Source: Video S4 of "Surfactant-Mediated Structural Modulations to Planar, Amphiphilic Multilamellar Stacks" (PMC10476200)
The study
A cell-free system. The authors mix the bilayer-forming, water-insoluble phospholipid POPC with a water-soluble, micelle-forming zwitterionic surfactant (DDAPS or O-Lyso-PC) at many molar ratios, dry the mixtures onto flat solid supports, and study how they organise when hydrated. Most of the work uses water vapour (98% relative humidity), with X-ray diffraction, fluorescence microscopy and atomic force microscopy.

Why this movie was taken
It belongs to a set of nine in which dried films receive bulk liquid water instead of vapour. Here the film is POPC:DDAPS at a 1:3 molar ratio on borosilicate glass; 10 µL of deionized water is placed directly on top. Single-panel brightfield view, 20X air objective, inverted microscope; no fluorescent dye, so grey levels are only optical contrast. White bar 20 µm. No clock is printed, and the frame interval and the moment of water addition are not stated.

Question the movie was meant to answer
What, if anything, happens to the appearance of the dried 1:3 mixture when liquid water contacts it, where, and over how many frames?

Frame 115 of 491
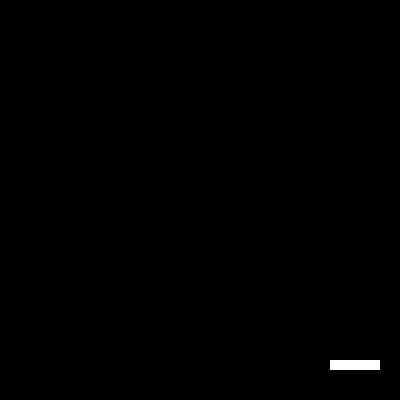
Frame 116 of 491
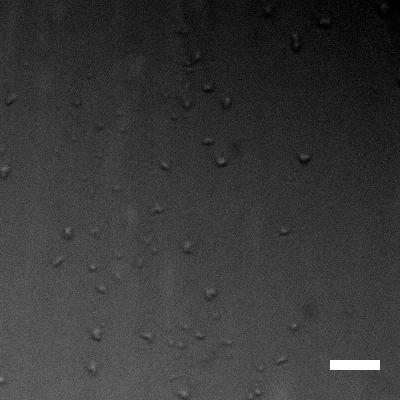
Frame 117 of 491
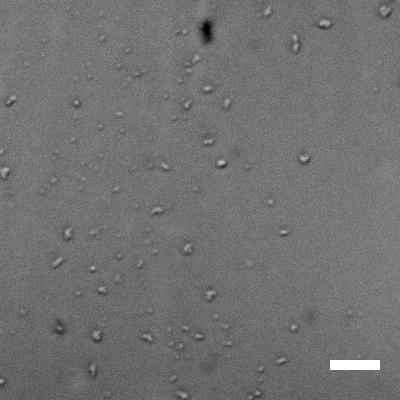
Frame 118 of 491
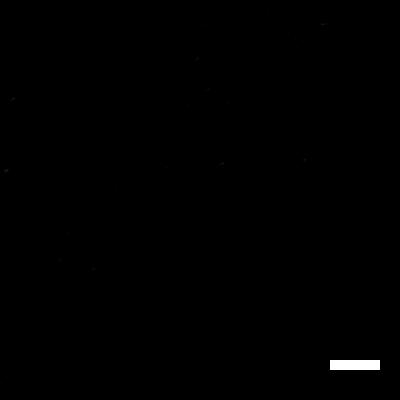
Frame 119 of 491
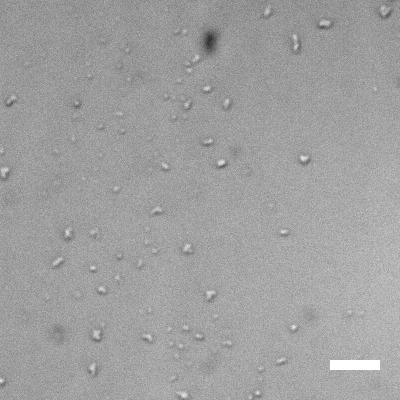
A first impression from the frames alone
Thick deposits disappear as fast as the thin film network. Seen: the network and every large deposit are present at frame 114 and absent at 116, and they do not return in full light at 117 and 119. No half-sized, swollen or eroded deposit is caught. Established: dissolution limited by diffusion should take longer for thicker material. Inference: such similar timing suggests very fast DDAPS-driven solubilisation with convection, or that the thick bodies were washed off whole and not dissolved. Two dark objects absent before wetting appear at 117, and a large blurred one glides above the glass from about 120, so detachment of at least some deposits is a real alternative to the micelle explanation. The blackout at 115 and the unknown frame interval limit the test.

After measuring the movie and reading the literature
Film and large lumps vanish; some grains stay
When water touched a dried film of fat and detergent, the film and all 13 of its largest lumps disappeared around a moment when the view went dark, while 18 smaller objects were still visible at the same spots; dissolving is the likeliest reason, but the movie is too slow to show it or to tell whether thick and thin parts went equally fast.

The key comparison cannot be made in this movie: whether thick deposits went as fast as thin film. The view is black at frame 115, dim at 116, and no frame interval is stated. 'As fast as' means only that both fell inside one unseen gap.

What is seen is solid for the large deposits. All 13 of 13 objects above 170 px in the dry film are gone, and their sites are near background by 116-117. In a 150-frame wet average they hold 1-2% of the earlier contrast, which rules out hidden, index-matched lumps. But 18 of 23 smaller objects still overlap something after wetting, against 0.6 of 36 by chance. So the first reader's 'every deposit' is right only for the large ones. The wet grains then stay constant to frame 365.

Several results limit this. Only 17 of 113 wet objects match a segmented dry object, so most grains may have been hidden by the network or formed on contact. The size rule does not repeat: in the 1:2 film 21 of 25 small objects go, and in the 1:4 film the largest object stays. In POPC alone, 2 of 3 objects of at least 170 px also score as lost, possibly film edges, so this count is not proof of dissolving.

Direct viewing of other movies helps more. The 1:2 film clears between two consecutive bright frames, so the blackout does not cause the loss. In the 1:4 film two composite bodies lose a smooth part and leave a granular core. POPC largely remains, the 1:1 film breaks into particles, and 1:3 O-Lyso-PC loses its film but keeps most dark bodies.

The likeliest cause is ordinary solubilisation by the detergent-rich mixture (about 65%). This is inference; no body is caught shrinking. Washing-off of whole large bodies remains open (about 25%): dark objects drift after wetting, and others could have left during the black frame. Streaks at 116 hint at dissolving plumes, weakly. By an assumed diffusion constant, a 10 µm lump needs only tenths of a second, so no convection need be invoked. Other detergents finish within 30 ms.

The authors already report dissolution into mixed micelles and leftover particles, in text and Figure S3. Left as new is a small point: in S4 some leftover grains overlap positions of dry objects. Their composition is unknown. Faster imaging with a lipid dye and side-fed water would settle both cause and rate.

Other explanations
1. Large bodies washed off whole, about 25% as the main route. For: moving dark objects from 117, black frame in which a flush could occur, tall bodies feel more flow, no shrinkage seen. Against: few floaters for 13 lost bodies, though others may have left the view unseen; small objects not displaced (does not exclude loss of large ones); 2 S5 cores stayed. 2. Index matching with material still present: <5% for large bodies (1-2% contrast left); not excluded for a very thin residual layer. 3. Focus change: <3%, large bodies visible at both dry focal planes and grains sharp afterwards; no focus record exists. 4. Stage jump or splice: <2%, 18 of 36 overlap, chance 0.6. 5. Dark frames as such: excluded by intact frames 113-114. 6. Identity and origin of wet grains (old insoluble dirt, glass flaws, surfactant crystals, new lipid precipitate): cannot tell. Similar grains occur on the POPC slide and across this slide.

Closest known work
Nearest: PMC10476200, the source (passages opened, supplement read): same movie, same dissolution, residual particles reported as floating; left as new is only the per-object count in S4 and that some residue overlaps dry positions. PMC10035035 (opened, passages): TX-100 solubilises DMPC mostly within 30 ms and DDM opens vesicles by about 40 ms; shows such events can outrun video; differs in vesicles and detergent added from outside. PMC6733941 (opened, passages): TX-100 on surface vesicles, swelling then lipid loss over seconds or longer; differs likewise. PMC11428285 (opened, passages): simulated lamellar surfactant breaks into micelles layer by layer; no deposits or grains.

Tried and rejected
Thick-versus-thin timing: cannot be run, black frame and unknown interval. Origin of the gliding blob: 131 px jump between 119 and 120, possibly two objects. Faint residual network: wet average correlates 0.099 with the focused dry film (shift null sd 0.013), above chance, but 0.017 with the defocused film (at chance); a trace of residue or small grains is possible, so complete loss of the thin film is not claimed. Plume streaks: single test, p about 0.04, not corrected for choices. Size rule in S3 and S5: not repeated. Subpixel displacement of kept grains and a second segmentation of S1 edges: not run, call limit.

